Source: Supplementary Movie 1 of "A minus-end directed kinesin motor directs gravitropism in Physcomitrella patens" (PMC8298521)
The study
The authors screen for moss mutants with altered gravitropism of the protonemata (filaments that grow at their tip cell), identify the gene GTRC, which encodes a protein of the kinesin family (KCHb), and examine where the protein is and what it does.

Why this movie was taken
It is part of the description of the GTRC protein in living cells. A tip cell of dark-grown protonema is filmed. In this line the mutated GTRC gene of the gtrC-16 mutant was replaced by GFP fused to the N-terminus of full-length GTRC, so green reports GFP-GTRC. Cells grew about 4 days in white light, then about a week in darkness. Single panel, one colour, spinning disk confocal, one frame every 250 ms; the printed clock runs from 0 to 9 s over 37 frames. Scale bar 5 µm. No inhibitor is mentioned. The description mentions a red arrow added by the authors to point out GFP-GTRC; it is not visible in the first or last frame. The large bright bodies are not identified, and the direction of the cell tip is not labelled.

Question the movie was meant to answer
How does the GFP-GTRC signal behave over seconds in the tip cell?

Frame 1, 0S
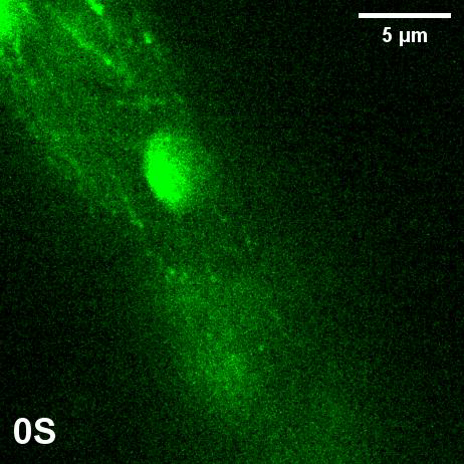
The tip cell of a dark-grown moss filament extends at its apex and, in wild type, bends growth upward, away from gravity. Its cytoplasm is organised by microtubules and actin, tracks that position organelles and supply the growing tip. GTRC (KCHb) belongs to the KCH group of kinesin-14 motors. In other work, KCH proteins carry an actin-binding calponin-homology domain and move toward microtubule minus ends, and moss KCHs help position the nucleus and support tip growth. Here GFP-GTRC replaces the mutated gene, so its signal shows where the protein resides; imaging every 250 ms tests whether it stays put, diffuses or travels along tracks.

At the start, GFP-GTRC is divided between a diffuse cytoplasmic pool and a structured pool of small puncta and short, broken lines, several roughly parallel to the cell's long axis. That pattern suggests motor clusters bound along cytoskeletal filaments, probably microtubules, although actin is possible and neither is labelled. Few puncta stand out in the hazier cytoplasm beyond the large bright body, partly because much of it may be out of focus. The bright bodies could be plastids contributing autofluorescence, so they cannot be read as GTRC accumulation. One frame cannot yet show movement or its direction.

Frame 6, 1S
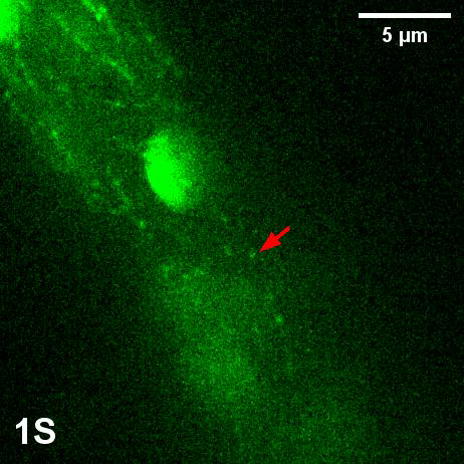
Some GFP-GTRC is now moving in a directed way. A small, faint punctum, the one the authors' arrow comes to mark, advances along the cell's long axis, away from the nearby large bright body, covering about 0.8 µm in this 1.25 s, roughly 0.6 µm per second; it was already moving before the arrow appeared. Another punctum further along holds its position once it appears, and the bright body itself barely shifts, so drift of the whole cell or bulk flow is unlikely to explain the advance.

The movement fits a small cluster of motors walking along a filament. In other work, single molecules of a truncated rice KCH walk toward microtubule minus ends at about 0.1 µm per second in vitro (PMC5852081), so this punctum is several times faster than that relative; living cytoplasm, the protein itself or several motors together may account for the difference. With microtubules unlabelled, the direction on the track can't be assigned here, and carriage by actin or on a small organelle remains possible. Elsewhere, the beaded lines brighten and fade in patches while keeping their general orientation, suggesting GTRC clusters binding, moving or detaching along tracks, though focus and noise also contribute.

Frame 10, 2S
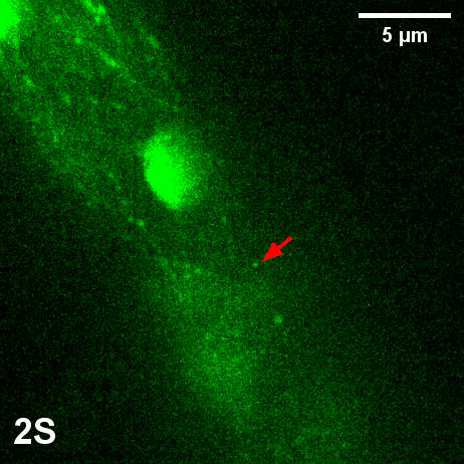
The marked GFP-GTRC punctum keeps travelling the same way, covering another half micrometre or so along the cell's long axis without a visible reversal. It dims briefly midway but reappears further along the same path, so it more likely stayed on its track than detached; its steps look uneven, although those differences approach the limit of what can be located. Over about two seconds, this persistence favours processive transport over free diffusion, which would tend to wander back and forth.

Not all GTRC clusters behave alike. The brighter punctum ahead stays in place, as does one beside the bright body, which argues again against streaming. Such clusters may be paused, inactive or anchored, perhaps through the actin-binding domain known in KCH proteins, but that is a guess. Along the linear arrays, bright patches reshuffle while the lines themselves persist, consistent with motor exchange on stable tracks, though individual patches cannot be followed confidently.

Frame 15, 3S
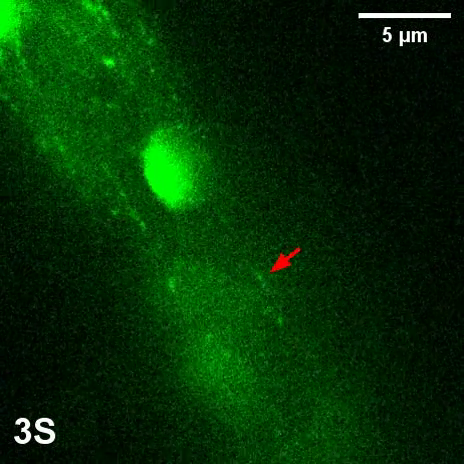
The marked GFP-GTRC punctum continues its run, gaining roughly another 0.7 µm in the same direction, away from the nearby bright body. It nearly vanishes partway through, then reappears slightly further on. A brief focus change or signal near the noise explains this better than release and free diffusion, although rebinding by another cluster cannot be excluded. Faint puncta now lie between it and the stationary punctum ahead, roughly in line, so several clusters may share one track or a bundle.

A second GTRC cluster is running too. On the opposite flank, on the far side of the bright body, a bright punctum that had crept only slightly now travels about 0.6 µm in 1.25 s, nearly parallel to the marked one and in the same sense. Two separate clusters moving at about half a micrometre per second while other puncta stay put points to motors on tracks rather than flow, and suggests that the tracks on both sides have the same polarity, if the same motor drives both.

Elsewhere, GTRC occupancy changes without obvious travel. A short beaded row beside the bright body becomes clearer while its end stays put, and deeper in the array one line fades while a compact patch remains at nearly the same place. GTRC decoration can thus be lost within a second, whether through detachment, filament movement or defocus.

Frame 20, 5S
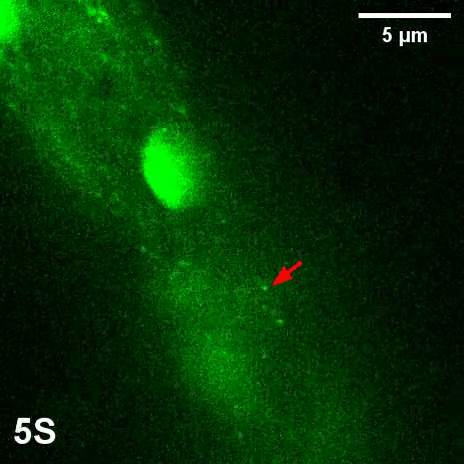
The marked GFP-GTRC punctum keeps running along the same path without a visible pause longer than a frame or two or any clear reversal, gaining about 0.65 µm in 1.25 s, roughly half a micrometre per second. It stays visible throughout this interval, which strengthens the case that a single motor cluster is moving processively and weakens the alternative of separate clusters rebinding. A fainter punctum just ahead of it disappears early on, through detachment or loss of focus. The punctum further ahead still holds its place, so the gap between the two is narrowing.

The second moving cluster, on the opposite flank, continues the same way for another half second or more at a similar or slightly higher speed, then dims into its surroundings. It had travelled about 1.5 µm in 3 s by the time it faded; whether it detached or left the focal plane cannot be told.

Other GTRC clusters turn over rather than travel. The bright patch in the array dims and is largely gone within about a second, the short row beside the bright body fades without its end shifting first, and a punctum in the hazier cytoplasm blurs away. GTRC probably exchanges between cytoplasm and tracks over seconds, although filaments moving out of focus, or the smoother encoding of these frames, could also hide faint puncta.

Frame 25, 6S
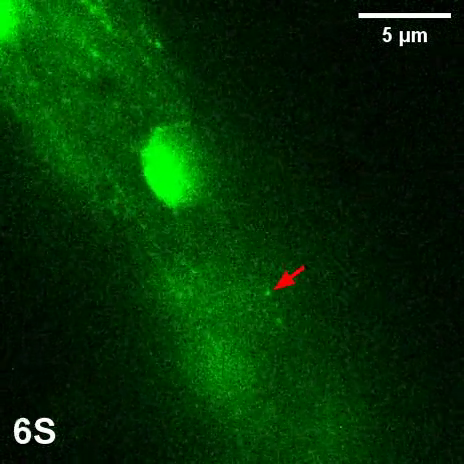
The marked GFP-GTRC punctum is still advancing along the same path, but more slowly: it gains only about 0.3 µm in 1.25 s, roughly half its earlier speed. Most of that gain comes in the first half second, and the later steps are close to the limit of what can be located. It stays visible and does not clearly reverse, so its attachment to a track seems intact. The motor cluster may be meeting drag or an obstacle, or entering a brief pause, but a tilt of the track out of the focal plane would also shorten its apparent steps. The punctum ahead dims once and returns at nearly the same place, now about 1.7 µm away, so the slowing is not contact between the two.

In the array beyond the bright body, GTRC again decorates beaded lines along the cell's long axis, and a punctum near the cell edge brightens without clear travel. Renewed binding to persisting tracks is plausible, as is a return to focus.

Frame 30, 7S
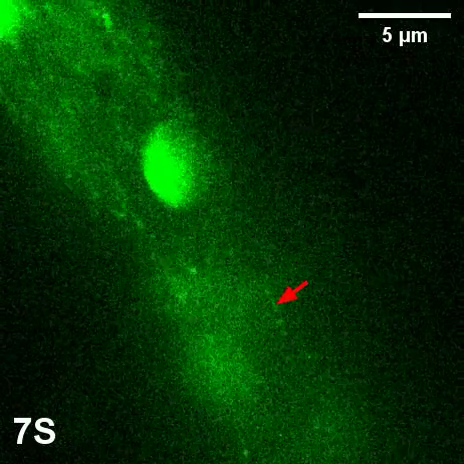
The marked GFP-GTRC punctum resumes its faster run. It advances along the same path by about 0.7 µm in 1.25 s, close to or slightly above its earlier half micrometre per second, so the preceding slowdown looks like a brief pause, a hindrance or a tilt of the track rather than the end of the run. Over the last half second it becomes faint and slightly drawn out, but a weak spot still lies on the path about where continued travel would put it. Continued attachment, with part of the cluster slipping out of focus, therefore fits better than release into the cytoplasm. The gap to the stationary punctum ahead, which also dims in place, closes from about 1.7 to 1 µm.

On the cell flank beside the bright body, GTRC comes to decorate a short beaded row along the long axis, and it persists for about a second. A punctum also brightens in the hazier cytoplasm without travelling. Clusters probably bind an existing track there, though a filament entering focus would look similar.

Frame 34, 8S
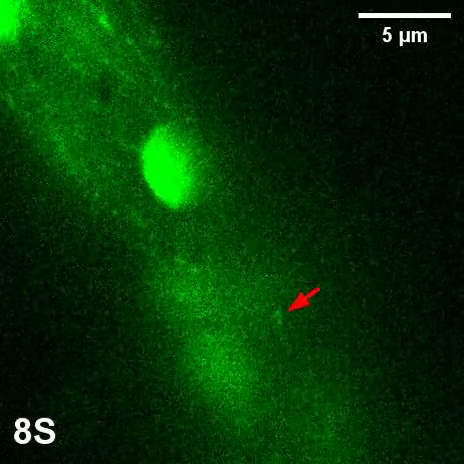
The marked GFP-GTRC cluster is brighter again, still on its track, and closes on the stationary punctum ahead. It advances about 0.5 µm in this second, close to its usual speed and again without reversing. The gap shrinks from about 1 µm to 0.6 µm while the two can still be told apart; by the end they are about 0.4 µm apart, near the resolution limit, and blur into one short streak along the path.

This convergence supports the idea that both clusters share a track or bundle, one walking while the other is paused or anchored. Whether they bind each other is unknown, since close neighbours would blur together at this resolution.

Elsewhere, the row on the cell flank flickers and fades, and the punctum in the hazier cytoplasm is lost, while beaded lines remain in the array beyond the bright body, consistent with continued GTRC turnover on tracks.

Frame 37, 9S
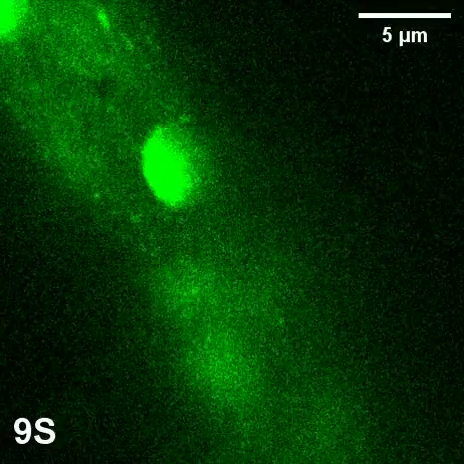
The travelling GFP-GTRC cluster has reached the place of the stationary punctum. The short streak the two formed contracts within half a second to one compact spot toward its far end, which is dimmer a quarter second later. The moving cluster may have joined the stationary one, or one may have detached or left focus. The spot does not stay brighter and the recording ends here, so neither a lasting merger nor a stop can be shown.

The run itself covered about 4.5 µm in just under 9 s, roughly half a micrometre per second, without clear reversal and with one slower stretch. This supports processive transport of GTRC along a track, though unlabelled microtubules and tip leave its polarity unresolved.

Elsewhere, a punctum appears at the flank of the bright body and stays put, while the array's beaded line thins to a compact patch. Most visible GTRC therefore turns over or sits still. Sustained directed travel was clear in two clusters, the marked one and the shorter run on the opposite flank, both in the same sense along the cell.

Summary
GTRC (KCHb) is a kinesin-14 of the KCH group, which in other work moves toward microtubule minus ends and carries an actin-binding domain. In this tip cell, GFP-GTRC is split between a diffuse cytoplasmic pool and a structured pool of puncta and beaded lines that probably lie on cytoskeletal filaments. From the start to nearly 9 s, one small cluster travels along the cell's long axis, away from the nearby bright body, covering about 4.5 µm at roughly 0.5 µm per second. It slows to about half that speed between 5 and 6 s, dims near 7 s without leaving its path, and reaches a stationary punctum between 8 and 9 s, where one dim spot remains. A second cluster on the opposite flank runs about 1.5 µm in the same sense between 1 and 4 s, also at about 0.5 µm per second, before fading. The bright body and several puncta barely move, so bulk streaming is unlikely. Meanwhile, beaded lines that are clear at 0 and 2 s become patchy by 5 s and sparse by 9 s.

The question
Over seconds, GFP-GTRC is dynamic and mixed in behaviour: much stays diffuse, some sits still or comes and goes along lines, and at least two clusters move steadily in one direction. Directed movement is well supported, by an almost unbroken run in the marked cluster and a shorter one in the second; the outcome at 9 s is ambiguous. Two runs in one cell cannot show how common such movement is. Without labelled microtubules, actin or cell tip, the movie cannot establish the track, its polarity or the cargo. In the companion recording of a light-grown cell, a marked GFP-GTRC punctum moves along a labelled microtubule away from the apex, but at only about 0.1-0.15 µm per second. If the same polarity holds here, both runs would head away from the tip, which is a guess.

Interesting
First, the marked run reaches a punctum that had held its place almost from the start. It could be an anchor, a microtubule end or a crossing with actin. Confidence is low, because two close spots blur together and the recording ends at once. Two-colour imaging with microtubules and actin, over many runs, would test whether stops share a site.

Second, decorated lines fade while the diffuse signal rises by 10-20%. Net bleaching therefore does not explain the loss. GTRC may detach within seconds, but confidence is low to moderate: a dark pocket in the haze from about 3 s suggests the focal plane may have shifted, and smoother encoding of some frames hides faint detail. FRAP and fast z-stacks with labelled microtubules would separate these.

Third, the diffuse signal stays concentrated in a patch beyond the bright body throughout. It could be local GTRC enrichment or simply thicker cytoplasm between vacuoles. The patch's persistence is clear, but enrichment is uncertain. Ratio imaging against a free fluorescent protein would tell.

